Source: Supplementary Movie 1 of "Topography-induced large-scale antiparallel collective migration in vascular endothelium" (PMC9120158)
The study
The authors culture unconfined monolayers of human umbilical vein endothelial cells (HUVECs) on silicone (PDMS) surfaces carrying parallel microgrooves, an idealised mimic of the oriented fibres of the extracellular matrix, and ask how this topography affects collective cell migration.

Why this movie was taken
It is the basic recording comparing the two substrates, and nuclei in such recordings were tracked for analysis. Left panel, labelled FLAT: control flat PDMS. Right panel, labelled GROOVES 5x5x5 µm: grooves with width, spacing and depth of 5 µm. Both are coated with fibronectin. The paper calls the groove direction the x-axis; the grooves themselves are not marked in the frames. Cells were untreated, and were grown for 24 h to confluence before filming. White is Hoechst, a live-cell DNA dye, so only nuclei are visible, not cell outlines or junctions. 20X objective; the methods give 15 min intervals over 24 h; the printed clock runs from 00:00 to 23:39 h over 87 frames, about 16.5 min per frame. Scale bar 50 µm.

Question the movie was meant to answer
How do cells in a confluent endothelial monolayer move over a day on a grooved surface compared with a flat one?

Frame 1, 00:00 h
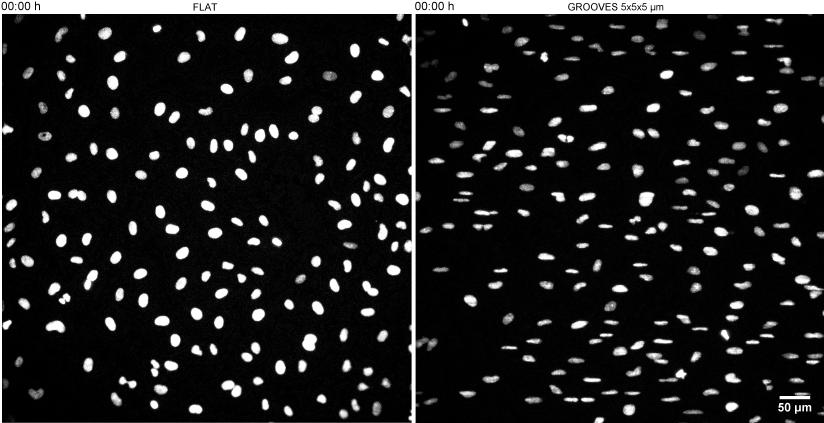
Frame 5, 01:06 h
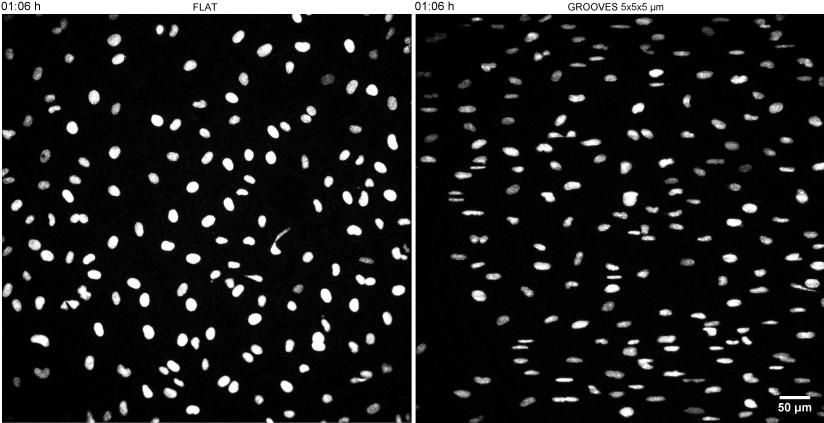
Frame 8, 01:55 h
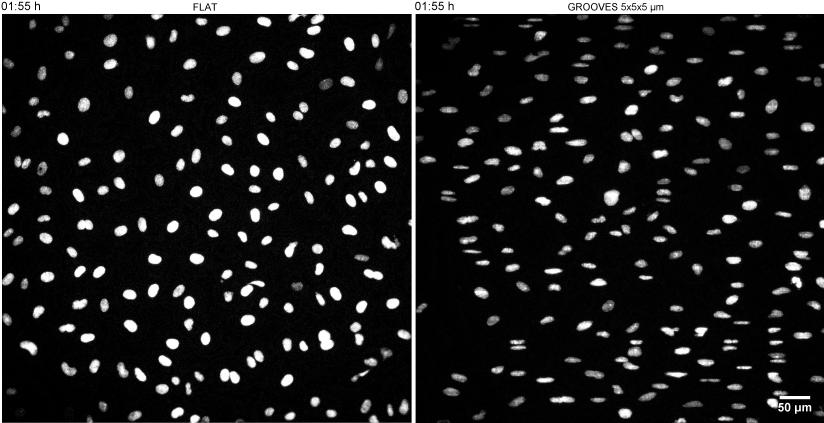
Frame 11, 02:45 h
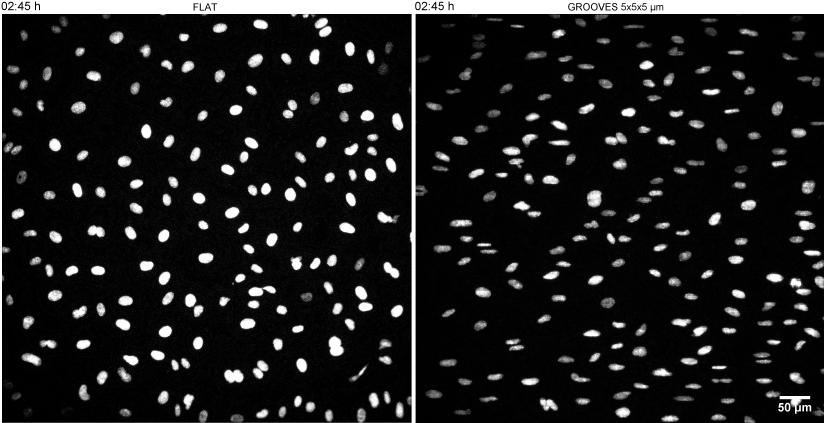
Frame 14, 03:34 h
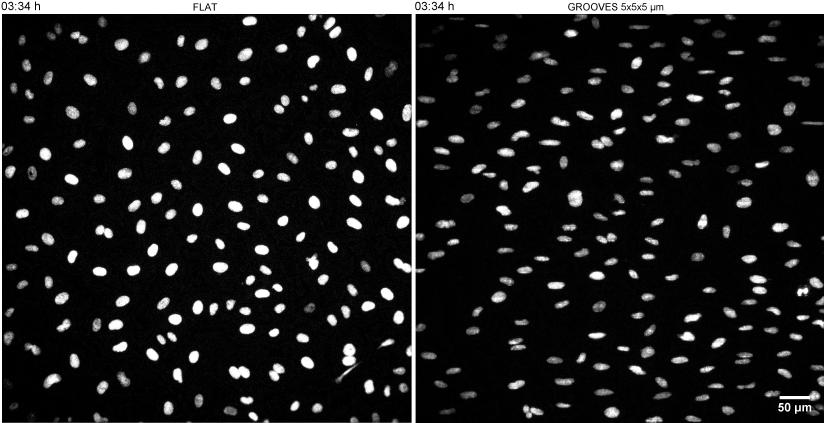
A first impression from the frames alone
Nuclear alignment decays while travel along the grooves stays strong. Seen in frames: at 00:00 many nuclei are slender and parallel. By about 03:00 the dense needle-like group in the lower part of the sheet already looks rounder, and late nuclei are often oblique. Summary measurements put orientational order at about 0.75 at the start, 0.5 at 13:45 and 0.35 at the end, while 75-93% of moving nuclei still head within 30° of the groove axis. Crosswise nuclei also travel along it (notes 4, 8). Inference: nuclear shape and migration guidance are separable. The nucleus may rise out of the grooves as cells crowd, while basal adhesions and stress fibres keep reading the ridges. Nuclear alignment would then be a poor proxy for contact guidance.

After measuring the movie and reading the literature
Nuclei lose groove alignment while cells keep direction
In one day-long recording of blood-vessel cells on a ridged surface, the nuclei gradually stopped lying parallel to the ridges, while the cells that were still clearly moving kept travelling along them.

At the start of the film the grooved sheet looks combed: slender nuclei lie along the grooves. A day later many are oval and oblique. Nuclear order falls steadily from 0.83 to about 0.50; the flat panel stays near zero. Followed individually, 77 of 119 long-tracked nuclei lost order against 66 of 122 on flat, but 20 of the 119 gained clearly. It is a drift of the population, not a rule for each nucleus.

Artefacts do not explain it. Blurring or dimming the first frame leaves order at 0.82-0.83, brightening a late frame gives 0.44-0.49, and cleaner outlines still show the fall.

Heading behaves differently. In the 87 long tracks with clear movement at both ends, nuclear order went from 0.77 to 0.59 and heading order from 0.76 to 0.78. Nuclei more than 45° off the grooves still moved within 30° of them in 21 of 31, 69 of 85 and 56 of 65 steps by thirds. They were somewhat less guided than aligned nuclei, and nuclear angle keeps a weak link to heading. The claim holds for moving cells only: without a speed cut, heading order dips late to 0.58, and noise accounts for that only if it is about 2 pixels. On flat silicone nuclei also predict heading poorly, so part of this is general to these sheets.

The cause is untested. The likeliest is release of nuclei from the grooves: the authors' later paper shows HUVEC nuclei caged in such grooves, entering and leaving, most often 2-24 h after plating, and this film starts at 24 h. Narrow nuclei become rarer (21% to 4%). Yet nuclei outside the caged class also lose order, and median width in long tracks is stable, so caging is not the whole story. Crowding is not supported. Ageing or light damage remain open. Fixed sheets show adhesions, actin and cell bodies along the grooves beside rounder or oblique nuclei, but nobody has followed them through this period here.

The source paper reports the guided travel, including in recordings begun at 48 h, and static alignment of bodies, actin and adhesions. I found no nuclear orientation over time. Its model takes orientation spread from displacement angles. With one recording and a close published relative, this is a real but modest result: a new case of known nuclear caging dynamics. The next step is junctions, actin and nuclei imaged together from 24 to 48 h in several fields.

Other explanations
1. Focus, bleaching, display scaling. Against: blurring frame 1 up to 2 px leaves S 0.82 (aspect ratio 2.09 to 1.67); half gain 0.83; frame 83 at gain 2 or 4 gives 0.49 and 0.44; dim and bright nuclei fall alike. Cannot rotate axes. About 4% for alignment; up to 30% for part of the loss of very slender nuclei.

2. Debris or mis-segmentation. With solidity >0.95 S still falls 0.82 to 0.56, so it adds a little. About 5%.

3. Turnover. Young v old tracks 0.63 v 0.66 and 0.55 v 0.59. A minor share; about 10% as main cause.

4. Cell bodies and stress fibres lose alignment in parallel. Not excluded: no outlines over time, and one cell followed in Supp. Fig. 6b becomes rounder at times. Fixed sheets with aligned bodies and actin speak against it, but not at the movie's end. About 30%.

5. Ageing, phototoxicity, depleted medium. Untested. Both panels slow (flat 21.7 to 9.3, grooves 23.5 to 14.1 µm/h) and fragments appear late. About 30%, and could drive the release.

6. Heading kept only by passive transport in streams. Plausible and not separable here. The x-velocity field in the paper's high-density sheet becomes more time-correlated up to about 10 h (Supp. Fig. 4b), which fits heading order rising early.

7. Selection by speed. The heading claim holds for movers only: 87 of 119 long tracks qualified, and the uncut measure falls late. This narrows the claim rather than removing it.

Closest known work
Nearest: PMC11923911 (opened), same group, 2025. Same: HUVECs, 5x5x5 µm grooves, Hoechst, 24 h; slender aligned caged nuclei entering and leaving grooves; deformation likeliest 2-24 h after plating and weaker in monolayers ('data not shown'); nuclear movement follows cell movement; more cross-groove movement when uncaged, as here (x/y 6.0-7.6 caged v 3.6-4.4). Left as new: the population order falling from 24 to 48 h of culture, including nuclei outside the caged proxy, with heading order kept in the same moving tracks; not in the passages I read. Conflict: it reports faster migration when caged; here no clear difference (26.4 v 27.3, 28.5 v 26.3, 16.6 v 16.1 µm/h).

PMC6373915 (opened): sparse fibroblasts on wrinkles; nuclear orientation and nucleus-Golgi position respond differently, and it cites earlier work in which nuclear alignment correlates with directional motility. Opposite direction (alignment gained), other cell type and density.

PMC5372752 (opened): aortic endothelium on silicon grooves, fixed samples only.

PMC11059169 (search result only): cell shape and contractile stress misaligned in confluent layers.

Two further searches found nothing closer. The group's single-cell v monolayer contact-guidance paper (its ref. 21) was searched for and not found.

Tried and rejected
Rejected: blur, gain and saturation as cause; debris (22); regional effect (22); local crowding (22); newborn cells as main cause (25); slowing as direct cause, since slow and fast nuclei have similar S within each period (36).

Came out against the reading, or limit it: 42 of 119 long tracks did not lose nuclear order, and 20 gained more than 0.2; uncut heading order falls to 0.58; off-axis nuclei are somewhat less guided than aligned ones; nuclear angle and heading are weakly but significantly coupled; flat nuclei are also poor predictors of heading, so the dissociation is not specific to grooves; median nuclear width is stable in long tracks; jitter explains the late dip only at about 2 px; the published higher speed of caged nuclei is not seen; final S of 0.35 not reproduced. No replicate.

